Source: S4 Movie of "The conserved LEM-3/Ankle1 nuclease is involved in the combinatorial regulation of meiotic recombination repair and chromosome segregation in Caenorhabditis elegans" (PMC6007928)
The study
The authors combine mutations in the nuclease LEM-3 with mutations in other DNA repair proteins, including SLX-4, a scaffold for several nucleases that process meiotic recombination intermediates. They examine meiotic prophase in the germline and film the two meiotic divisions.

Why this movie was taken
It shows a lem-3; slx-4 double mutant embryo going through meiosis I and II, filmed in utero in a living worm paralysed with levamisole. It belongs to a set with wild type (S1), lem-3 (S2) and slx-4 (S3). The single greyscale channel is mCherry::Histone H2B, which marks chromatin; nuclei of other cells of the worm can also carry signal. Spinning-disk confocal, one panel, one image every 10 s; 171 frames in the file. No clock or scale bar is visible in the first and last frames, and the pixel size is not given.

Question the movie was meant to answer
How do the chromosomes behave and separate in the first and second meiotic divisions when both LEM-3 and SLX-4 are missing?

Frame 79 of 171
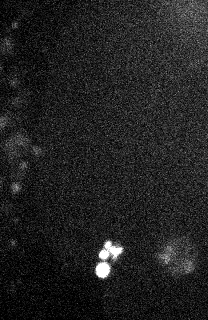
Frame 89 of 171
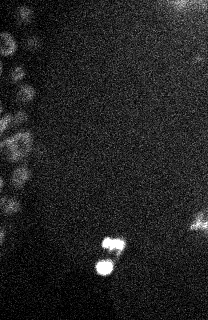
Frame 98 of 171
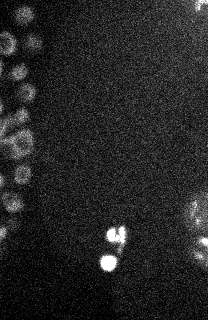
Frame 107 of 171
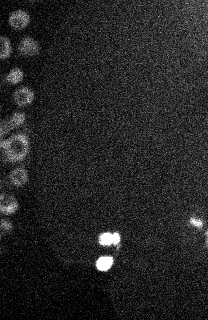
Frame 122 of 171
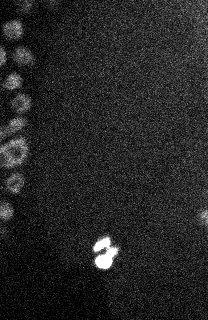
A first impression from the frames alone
Chromatin tail is stretched toward the first polar body before anaphase II begins. Seen: a tapered tail appears on the plate end, becomes a bright Y-shaped arm by frame 93, thins by 98-102 and nearly spans the gap to the ball, while the retained set has not split. Known: sisters should still be held by cohesin, so meiosis II segregation does not readily explain a tail aimed at the discarded set. Inference: a meiosis I link survived cytokinesis and was carried into meiosis II. The anaphase I gap had looked empty by frame 64, so a link may have fallen below H2B detection and become visible again.

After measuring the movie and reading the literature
Chromosome thread to first polar body, already published
In one worm egg lacking two DNA-repair proteins, a thin chromosome thread runs from the chromosomes kept in the egg toward the set discarded in the first division, before the second division starts, and the source paper's figure already marks such a thread with an arrowhead.

In worm oocytes homologues part in meiosis I, one set is discarded in the first polar body, and the retained set re-forms a plate before its sister chromatids part. If recombination leaves homologues joined, the retained chromosomes could stay tied to the discarded ones. Whether this tail is one thread carried through both divisions, and physically attached, cannot be tested in this single-plane histone movie of one embryo.

The tail itself is real. From frame 87 to about 108 a tapering strand leaves the right end of the retained plate and points at the round mass below. Just outside that mass, the strand side is brighter than the opposite side in 22 of 22 frames, at a steady 30-45 degrees. The plate has not divided. The reported thinning with distance holds for frames 87-106 but not for the whole interval.

Neither of the two control movies that can be judged shows a tail, counting two further embryos viewed by eye. At gaps of 9-12.5 pixels the space reads 38 in this embryo and 5 in wild type, or 8 with noise added; at shorter gaps the ranges just touch. The lem-3 gap is wider, so that comparison is weaker. In the slx-4 movie the polar body is out of focus.

A meiosis I link carried into meiosis II is the best reading, but only partly shown. A thread joins the sets in early anaphase I and fades by frames 60-65; the masses then touch in projection at 74-84. Later behaviour favours a tether: in anaphase II the outer chromatin is a rod attached to the discarded mass, with a thread to the retained set. A tilted free arm, or a contact made after anaphase I, remains possible.

The finding is not new. Fig 7F of the source paper shows this genotype in metaphase II with a red arrowhead on such a tail; by eye the panel is frame 108 or 109. The text gives meiosis II linkage in 19 of 19 double-mutant embryos and proposes intermediates that persist into the second division. It does not say that the link runs to the first polar body, but the figure shows it.

Oocytes with excess crossovers have DNA tethers between first polar body and metaphase II spindle, and tethered or aneuploid spindles rise when LEM-3 is depleted (PMC7508374). Earlier resolvase mutants kept the first polar body near the meiosis II plate, with bridges sometimes invisible when stretched or out of plane (PMC3715425), which could explain the apparently empty gap.

Verdict: a correct observation, already marked in the source paper; low interest.

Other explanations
(a) A tilted or stretched chromosome arm with a free end lying over the ball: about 15%. For: single plane; the last pixels near the ball are faint; the tail also fades when the masses are close (107-108). Against: constant angle for 22 frames, later rod attached to the ball, none in the controls.
(b) A new contact made when the two sets touch in frames 74-84: about 8%. For: signal at background at 64-66 and the tail appears after the contact. Against: a bridge was already there in anaphase I, and the 59-68 gap stays slightly above wild type (not conclusive).
(c) Halo, noise, bleaching or display scaling: under 2%, against 22 of 22 one-sided frames and the noise-matched comparison. The added noise reached 7.4 after smoothing against 10.3 in the main movie, so the match is incomplete, but the ring test is within the same frames.

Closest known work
PMC6007928 (source; passages and the results/discussion section read): same movie, such a link arrowed in Fig 7F.
PMC7508374 (nearest other paper, relevant sections opened): fusion chromosome meT7 with excess crossovers. Anaphase I bridges persist as tethers between first polar body and MII spindle; tethered or aneuploid MII spindles rise from 15/41 to 20/28 with lem-3 RNAi; the tethered sister went to the second polar body in 4/5 live movies. Same phenomenon; differs in the cause of the link and in having tubulin and fixed imaging. Left as new: nothing beyond the same sight in the lem-3; slx-4 genotype, which the source figure already shows.
PMC3715425 (passages opened): mus-81; xpf-1, slx-1; xpf-1 and mus-81; him-6 embryos keep the first polar body close to the MII plate; bridges not always visible because stretched or out of the single plane. Different genotypes.
PMC5820297 (listing only): LEM-3 at the midbody resolves mitotic bridges.
PMC3715453 and PMC11975286: word searches gave no match.

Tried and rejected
Halo, noise or scaling artefact: rejected. Following the thread from frame 59 to 87: not possible, background at 64-66 and merged masses at 74-84. Tail strength as a tension readout: inverse with separation over 87-106 but not significant over 87-108, so not claimed. slx-4 as an MII control: its high values (median 55) come with a defocused ball and chromosomes touching it, so it neither supports nor refutes. Faint anaphase I signal at 59-68 as proof of a persisting thread: noise-added wild type reaches 32 in single frames, so not claimed. Chromatin content of the tail: masses saturated.

